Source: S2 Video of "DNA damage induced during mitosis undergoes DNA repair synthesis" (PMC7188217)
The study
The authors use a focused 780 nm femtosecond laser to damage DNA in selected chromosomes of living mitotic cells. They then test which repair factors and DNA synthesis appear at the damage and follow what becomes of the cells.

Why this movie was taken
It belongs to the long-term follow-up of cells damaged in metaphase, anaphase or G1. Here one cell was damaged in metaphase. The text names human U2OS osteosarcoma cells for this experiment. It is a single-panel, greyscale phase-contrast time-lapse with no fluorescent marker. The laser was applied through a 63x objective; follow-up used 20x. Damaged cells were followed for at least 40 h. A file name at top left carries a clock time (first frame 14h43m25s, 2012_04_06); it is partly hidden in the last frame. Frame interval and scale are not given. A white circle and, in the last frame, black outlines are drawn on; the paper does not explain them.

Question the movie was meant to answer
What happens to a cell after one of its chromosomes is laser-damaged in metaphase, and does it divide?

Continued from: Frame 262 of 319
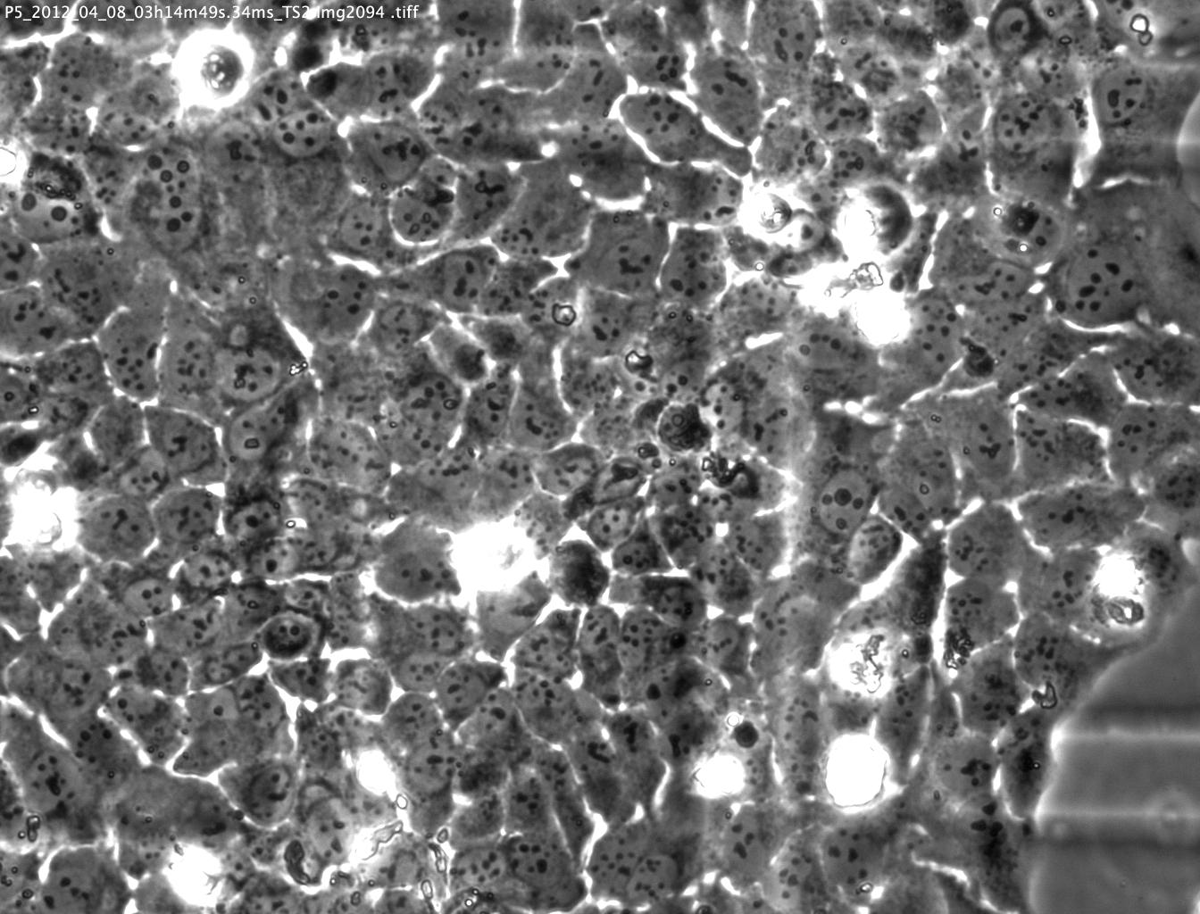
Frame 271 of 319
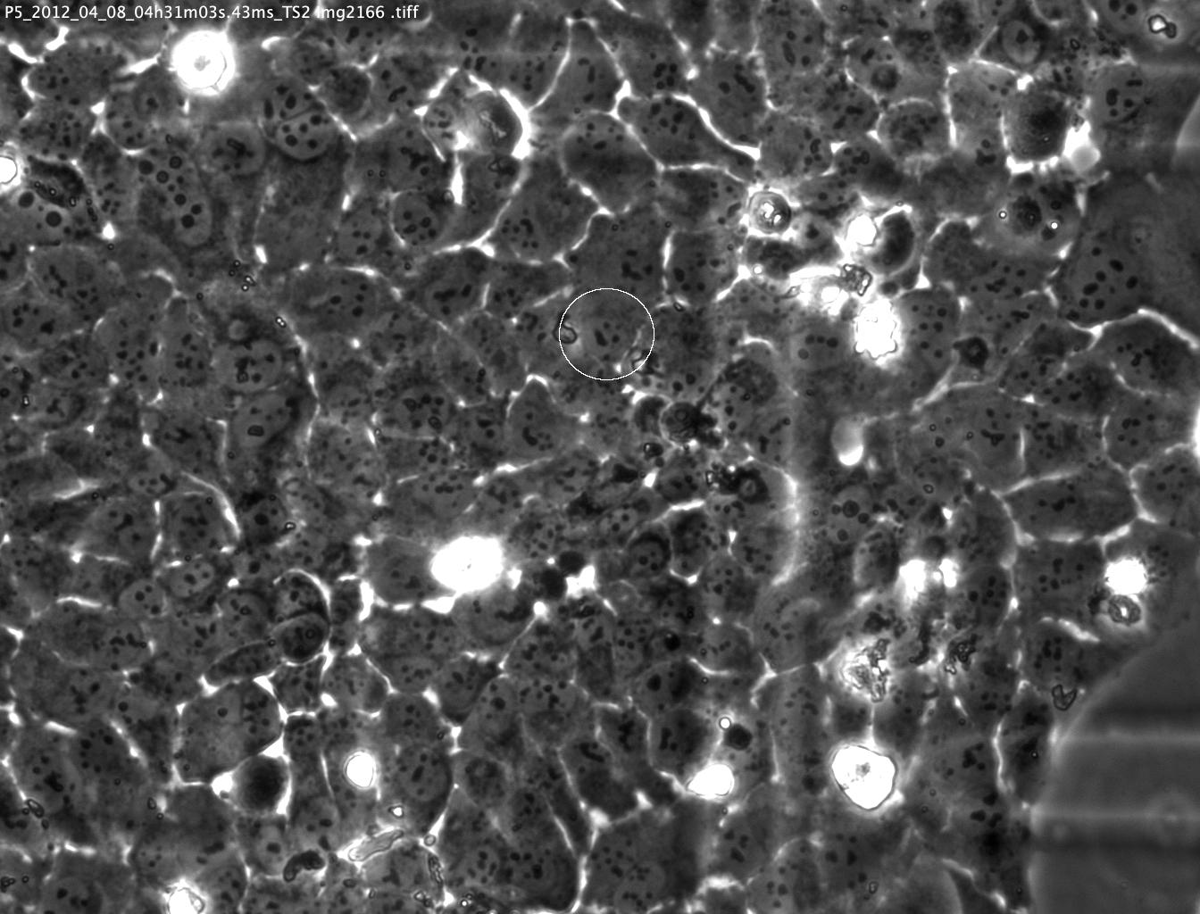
The circled cell still shows no second mitosis almost 38 hours into the movie: it lies flat with nucleoli in the circle at 04:14 and 04:31. The compact pair just outside it has spread into the sheet, probably rebuilding adhesions after division. Several touching neighbours have now divided, so its lack of mitosis is not due to a general block, but the daughters of the metaphase neighbour have not divided either, and damage need not be the reason.

The cell that had retracted near the free edge thickens and rounds by 03:57, then gives way to small bright and dark pieces by 04:31. A thick, dark interior cell breaks up similarly, leaving two small, dark bodies among bright pieces by 04:31. Both could be dividing with blebbing, but apoptotic fragmentation could look the same; respreading would favour division.

Other cells dome or retract, probably as cortical tension rises for mitosis. The bright interior cell beside the fragmented one stays raised and becomes oval without a furrow, so slow mitosis or death remains possible. The persistent sphere still has not cleaved.

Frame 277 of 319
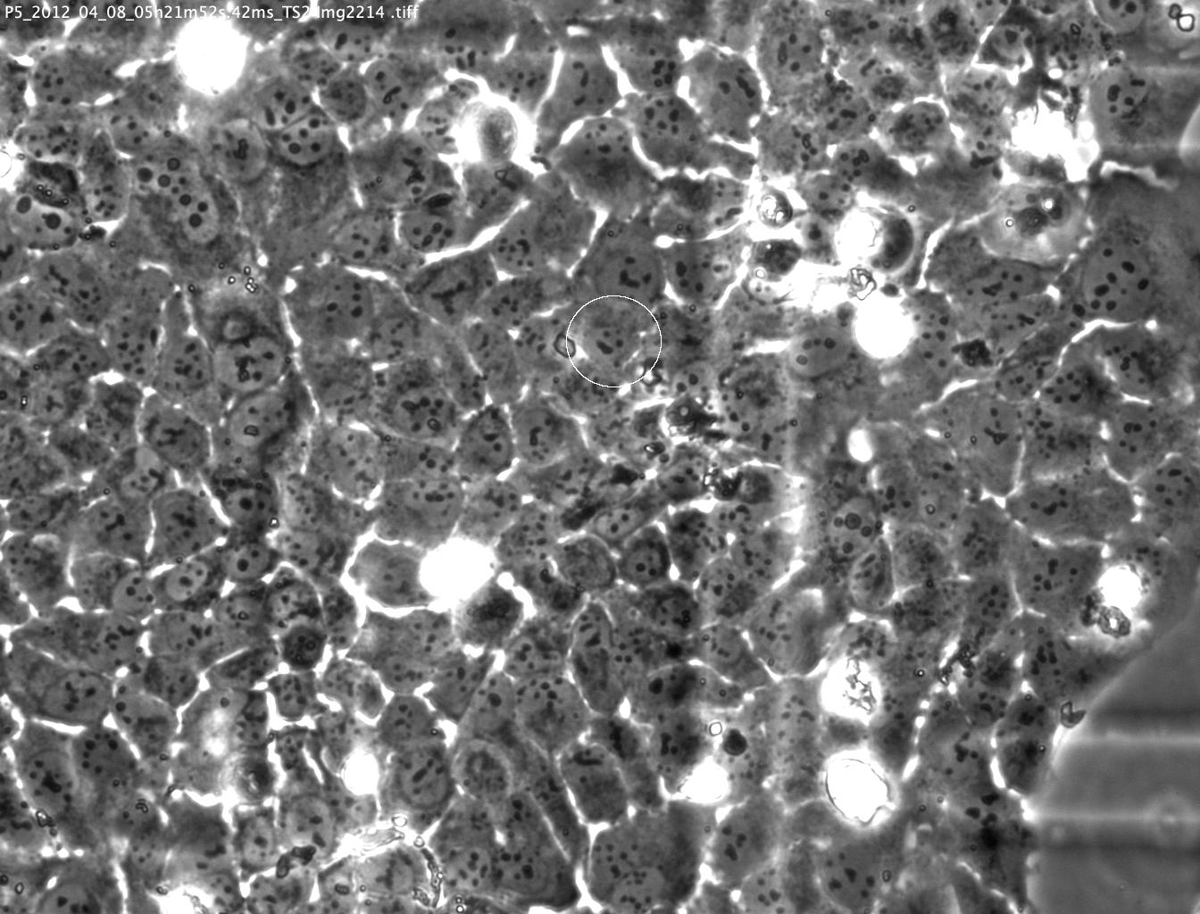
The two cells that had broken into dark and bright pieces were probably dividing, since both respread instead of leaving lasting fragments. The interior cell's small dark bodies broaden from about 04:47, and a thick, granular cell lies beside the bright neighbour by 05:21. The bright pieces near the free edge fade by about 04:56 and flat cells occupy that place. Not every daughter can be followed, but recovery argues against apoptosis.

More cells are losing adhesion. Toward the upper free edge, a thick, dark cell turns abruptly refractile between 05:04 and 05:13, while a cell near the top rounds gradually into a smooth dome. Both could be entering mitosis, though no plate is visible and the dome could be a blister.

The raised interior cell remains uncleaved after about three hours, strengthening prolonged mitosis or death. The circled cell stays flat with nucleoli at 05:21, almost 39 hours into the movie, so if correctly tracked it still shows no second mitosis.

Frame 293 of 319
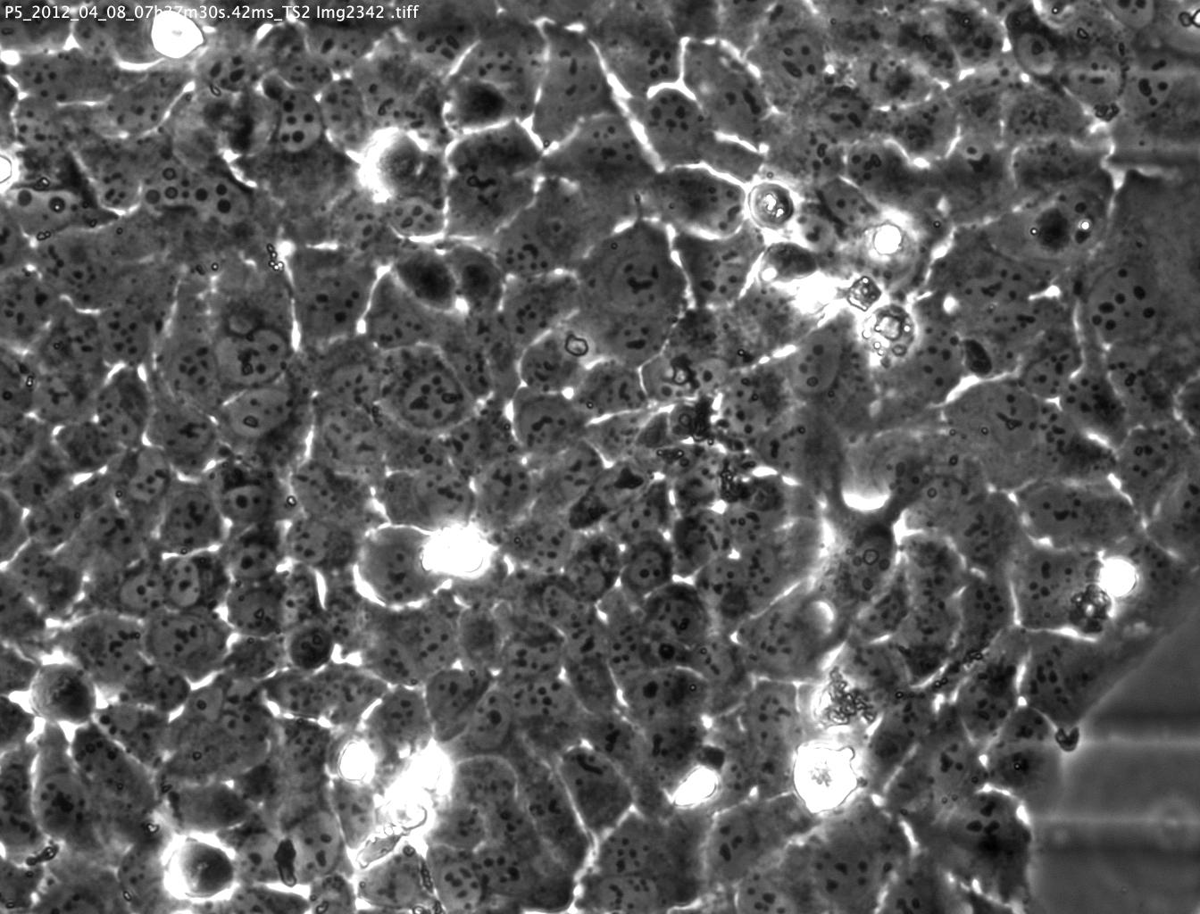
Mitosis is continuing around the formerly circled cell, and one neighbour gives a clear example. It thickens and pulls back by 05:47, is round by about 06:29 with a narrow bar across its middle, very probably a metaphase plate, and splits into two refractile lobes by about 06:55. Two compact, dark daughters lie there by 07:37. A larger cell farther up shows a similar line by about 06:55, then gives way to dark pieces that are already respreading, probably a faster division. The smooth dome near the top also became lobed and was replaced by thick, dark cells, so mitosis is now likelier than a blister.

Death continues too: a bright round cell in the upper cluster collapses into a coarse, vesicle-like remnant by 07:37. The raised interior cell remains uncleaved after over five hours, and the persistent sphere near the lower edge becomes angular and lobed from about 07:29, after many hours with a smooth outline.

The circle, last drawn near 06:12, held a flat cell with nucleoli, which has not rounded since. Almost 41 hours into the movie the circled daughter shows no second mitosis, but neither do the two daughters of the metaphase neighbour. Delay is real, yet neither its cause nor its permanence is shown.

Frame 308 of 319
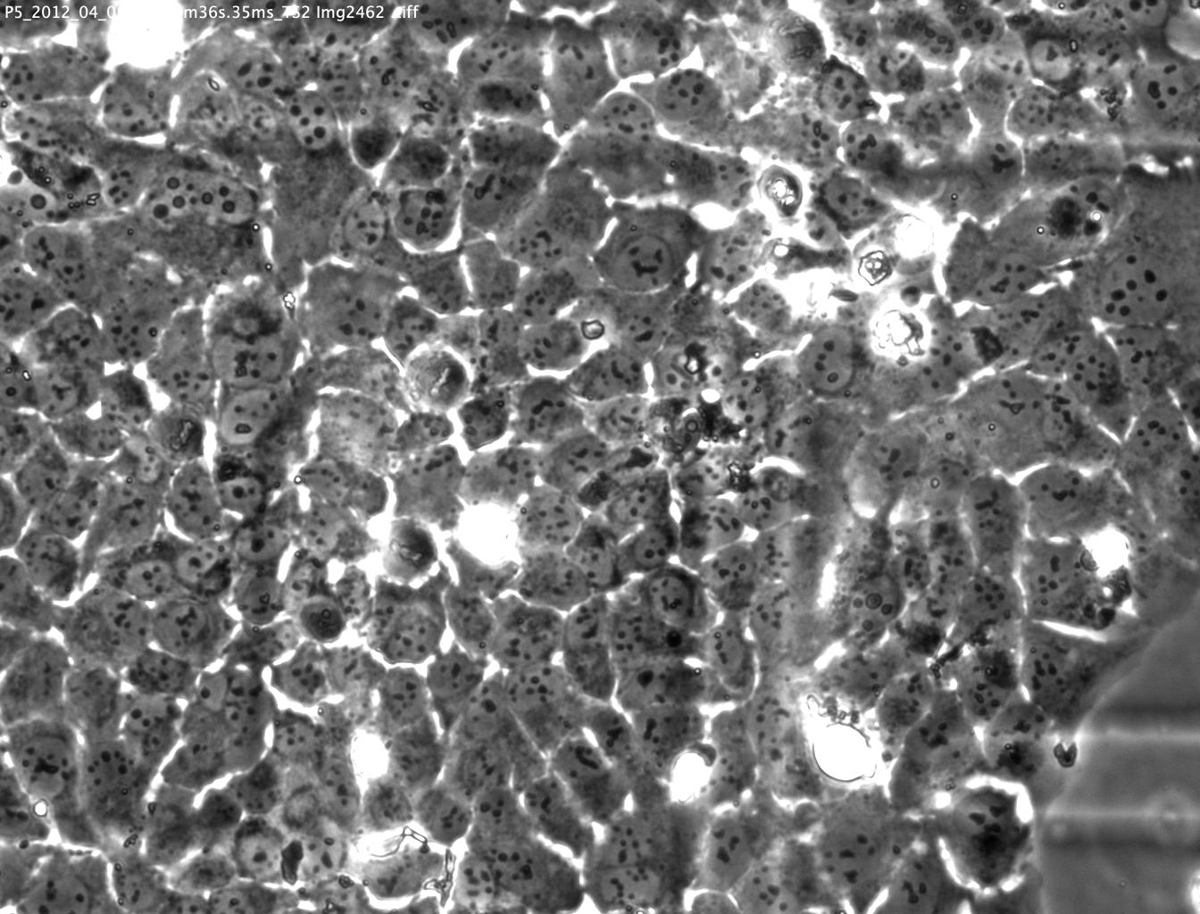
Mitosis is still running through the sheet, near the circled daughter. A large, flat cell below the pair that divided around 06:55 darkens by about 08:36, is domed by 08:53 and from about 09:20 carries a bright bar, very probably its metaphase plate. It is a neighbour: the circled daughter, recognisable beside its piece of debris although no circle is drawn, lies flat with nucleoli in the same frames.

A second interior cell, beside the persistently bright one, also thickens and is now fully round with a streaky central band, probably condensed chromosomes on a plate. The four raised cells seen at 07:37 along the side and lower interior and near the top mostly gave way to dark cells within about an hour, then respread, supporting division.

The bright interior cell remains uncleaved after over seven hours, favouring mitotic arrest or death. The persistent sphere near the lower edge bulges out a large bleb at about 08:36 and rounds up again by 08:53, more in keeping with a dying cell than with cytokinesis. At the lower free edge another cell contracts as gaps open around it; its fate is open.

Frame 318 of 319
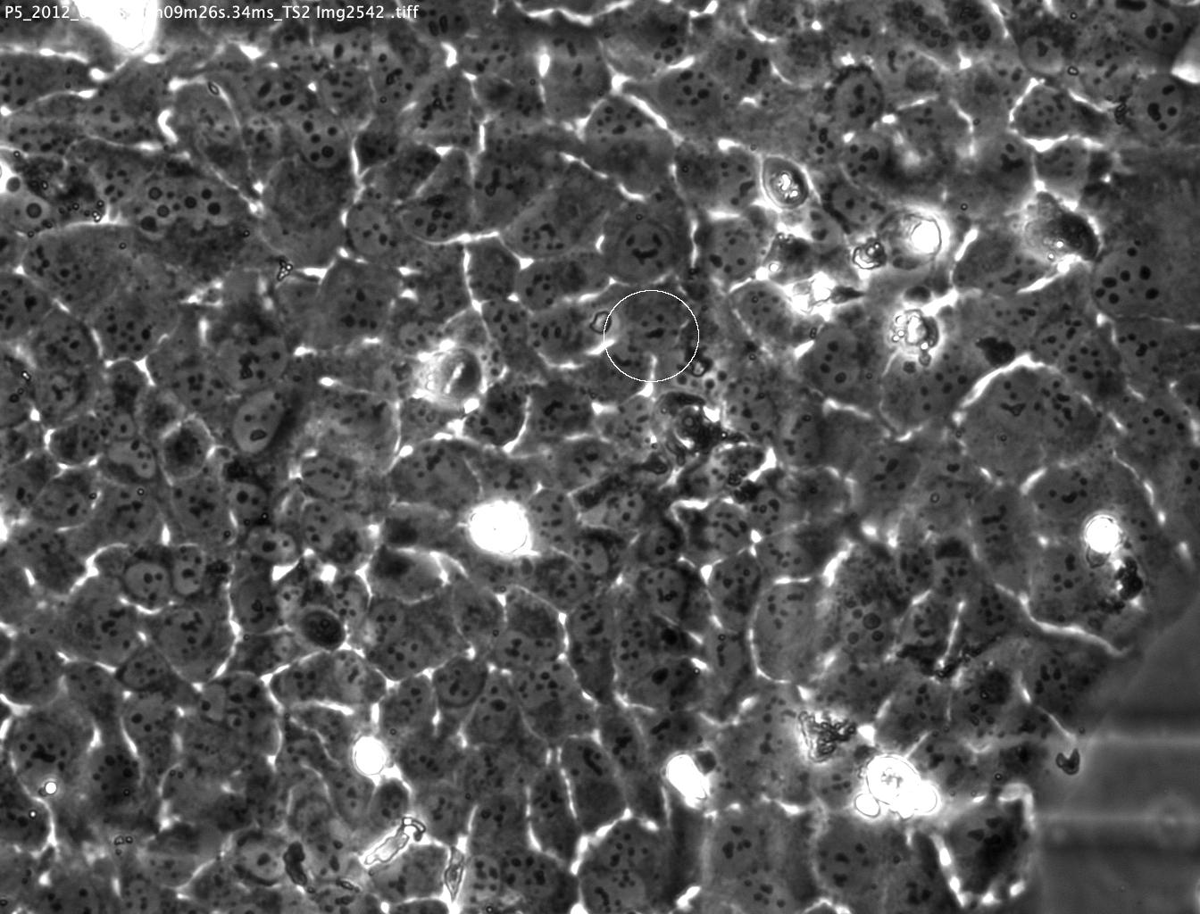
The circled cell still shows no second mitosis more than 44 hours into the movie. The circle, redrawn by about 10:35, encloses the flat cell with nucleoli, still beside its piece of debris, at 11:09. The domed neighbour keeps its metaphase plate without cleaving, for nearly two hours by now, a slow metaphase that suggests chromosomes not yet properly attached.

The rounded cell beside the persistently bright one divided, confirming its metaphase plate: it broke into refractile lobes by about 10:01, became dark pieces by 10:27 and then respread. A small cell farther from the free edge probably divided too, with bright lobes at 10:10 and compact dark cells afterwards.

The long-persistent sphere near the lower edge blebs again from about 09:53, throws out a bulge almost its own size by 10:10 and shrinks to a lobed, granular body, probably dying. The coarse clump beside it is separate: it is the remnant of the cell that lost its outline on the first night. An upper free-edge cell contracts into a dark, raised lens; its fate is open.

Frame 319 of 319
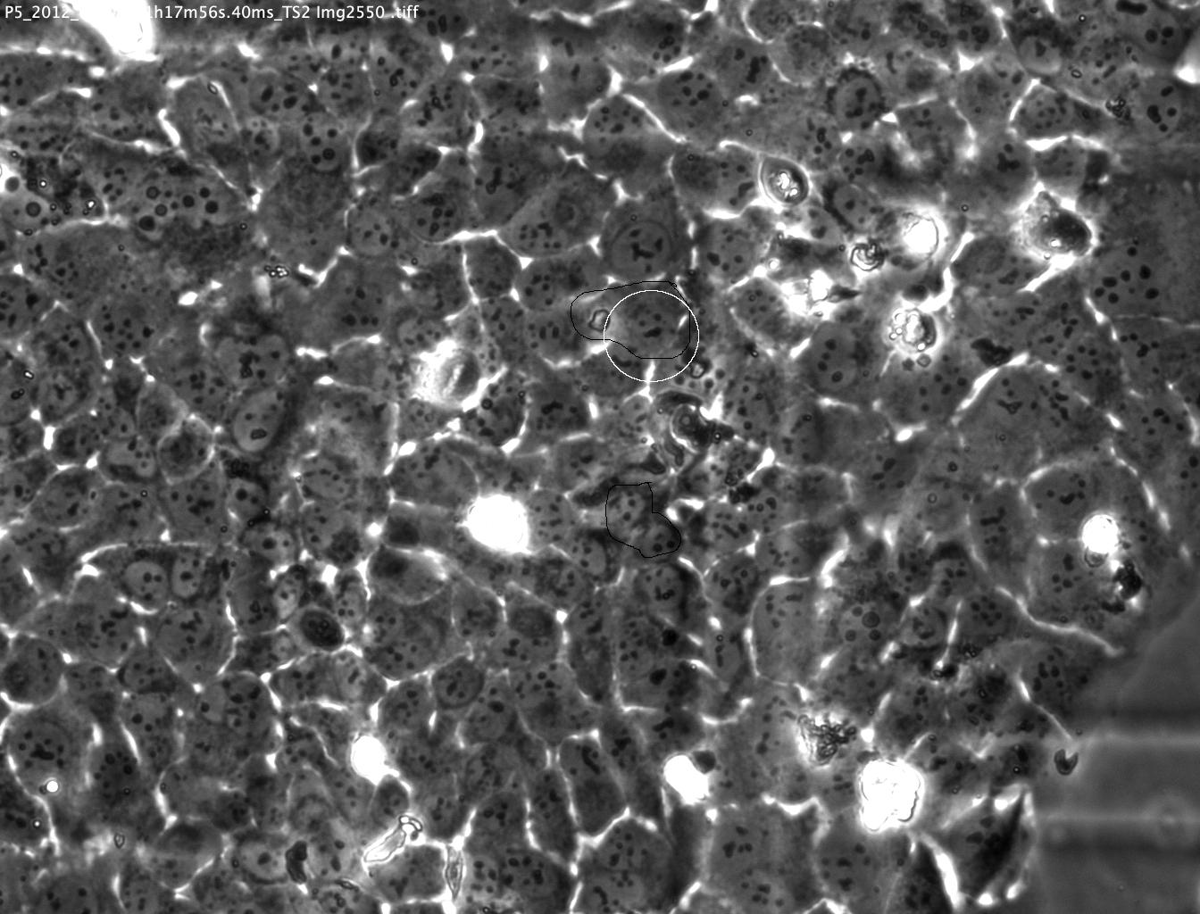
The circled daughter ends the movie alive, attached and in interphase about 44.5 hours after it began, with nucleoli still distinct and no sign of rounding. One of the newly drawn black outlines takes in this cell and the piece of debris at its margin. The other, farther down, encloses two adjacent cells, each with its own nucleus and, through most of the movie, a visible border between them. Followed back, these are the two daughters of the metaphase neighbour of the first frame, and neither has rounded or divided since. The outlines therefore probably do not mark two sisters of one damaged cell, unless the lower cell had been irradiated too.

The circled daughter fits prolonged delay or arrest. But a pair born within the same hour, with no sign of having been damaged, behaved alike, so the laser need not be the cause. A damage response such as p53 signalling is possible but untested here.

Elsewhere, the blebbing body near the lower edge draws in or loses its lobes, supporting death. Beside it, a flat cell contracts into a dark, folded shape as gaps open around it. The upper free-edge cell rounds further, its fate open. The raised interior cell has not cleaved, though its central band is less distinct, and the persistently bright cell remains undivided.

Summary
A U2OS cell divides by rounding up, aligning and separating its chromosomes, and pinching into daughters that re-adhere and rebuild nuclei. From other work, cells past late prophase are committed to finishing division even with DNA breaks, and full checkpoint signalling returns only in G1 (PMC4270212).

The circled cell was already two-lobed at 14:43 on 6 April, probably in late anaphase or cytokinesis. Two cells replaced it within about 25 minutes; the circled daughter was flat by about 16:00 and its sister more slowly. The circle, redrawn many times, stays on one flat cell with nucleoli. At 11:17 on 8 April, about 44.5 hours in, this cell was still attached and had shown no second mitosis.

Cells in contact with it divided, one at 22:12–23:03 on 7 April and others at about 00:08–01:50 and 01:33–02:57 on 8 April. But the two daughters of the metaphase neighbour, born within the same hour, also stayed undivided to the end. Other cells contracted, blebbed or collapsed, and nothing links those deaths to the laser.

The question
The movie answers the question partly. The damaged cell very probably completed its division (frames 1–18), although irradiation, metaphase and the lesion itself are not visible. The circled daughter survived and did not divide again (frames 18–319); the sister was not circled and its borders are hard to follow, though no rounding was noticed where it spread.

Divisions of touching neighbours (frames 222–231, 240–254, 250–260) argue against a general failure to cycle. They do not make damage the cause. The second outline in frame 319 encloses the metaphase neighbour's two daughters, which were equally undivided though not known to be irradiated. In the companion movie of another metaphase-damaged cell, the two daughters divided about 36 and 40 hours after the laser, so 44.5 hours exceeds those cycles only modestly. I favour delay, with arrest possible. Permanence, cause and repair state remain unknown.

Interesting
1. The nearest available comparison behaves like the damaged cell: the metaphase neighbour's daughters, side by side in the lower outline of frame 319, show no mitosis for about 44 hours. Crowding or naturally slow cycling could explain both, or the neighbour may have been irradiated too. Confidence in the tracking is fairly high, in the cause low. U2OS cells carry a WIP1 mutation that is reported to raise the threshold for damage signalling (PMC12316910), so p53-dependent arrest should not be assumed. Marked irradiated and sham-irradiated pairs, with a cell-cycle reporter and p21 and 53BP1 staining, would test this.

2. One interior cell, not known to descend from the target, pulls away with granular, vesicle-filled contents and stays bright and raised without cleaving from 02:15 to 11:17 on 8 April. No plate is seen at its onset, which favours death over mitotic arrest. Labelled chromosomes, cyclin B1 and a membrane-permeability dye would separate them.

3. A large cell with several conspicuously round nucleoli appears in similar surroundings, far from the target, in frames 1, 68, 189, 271 and 319. It may be a polyploid, slowly cycling cell, perhaps with reduced ribosomal RNA synthesis. Confidence is low because it was not tracked continuously. DNA-content measurement, EdU and nascent-RNA labelling would test this.

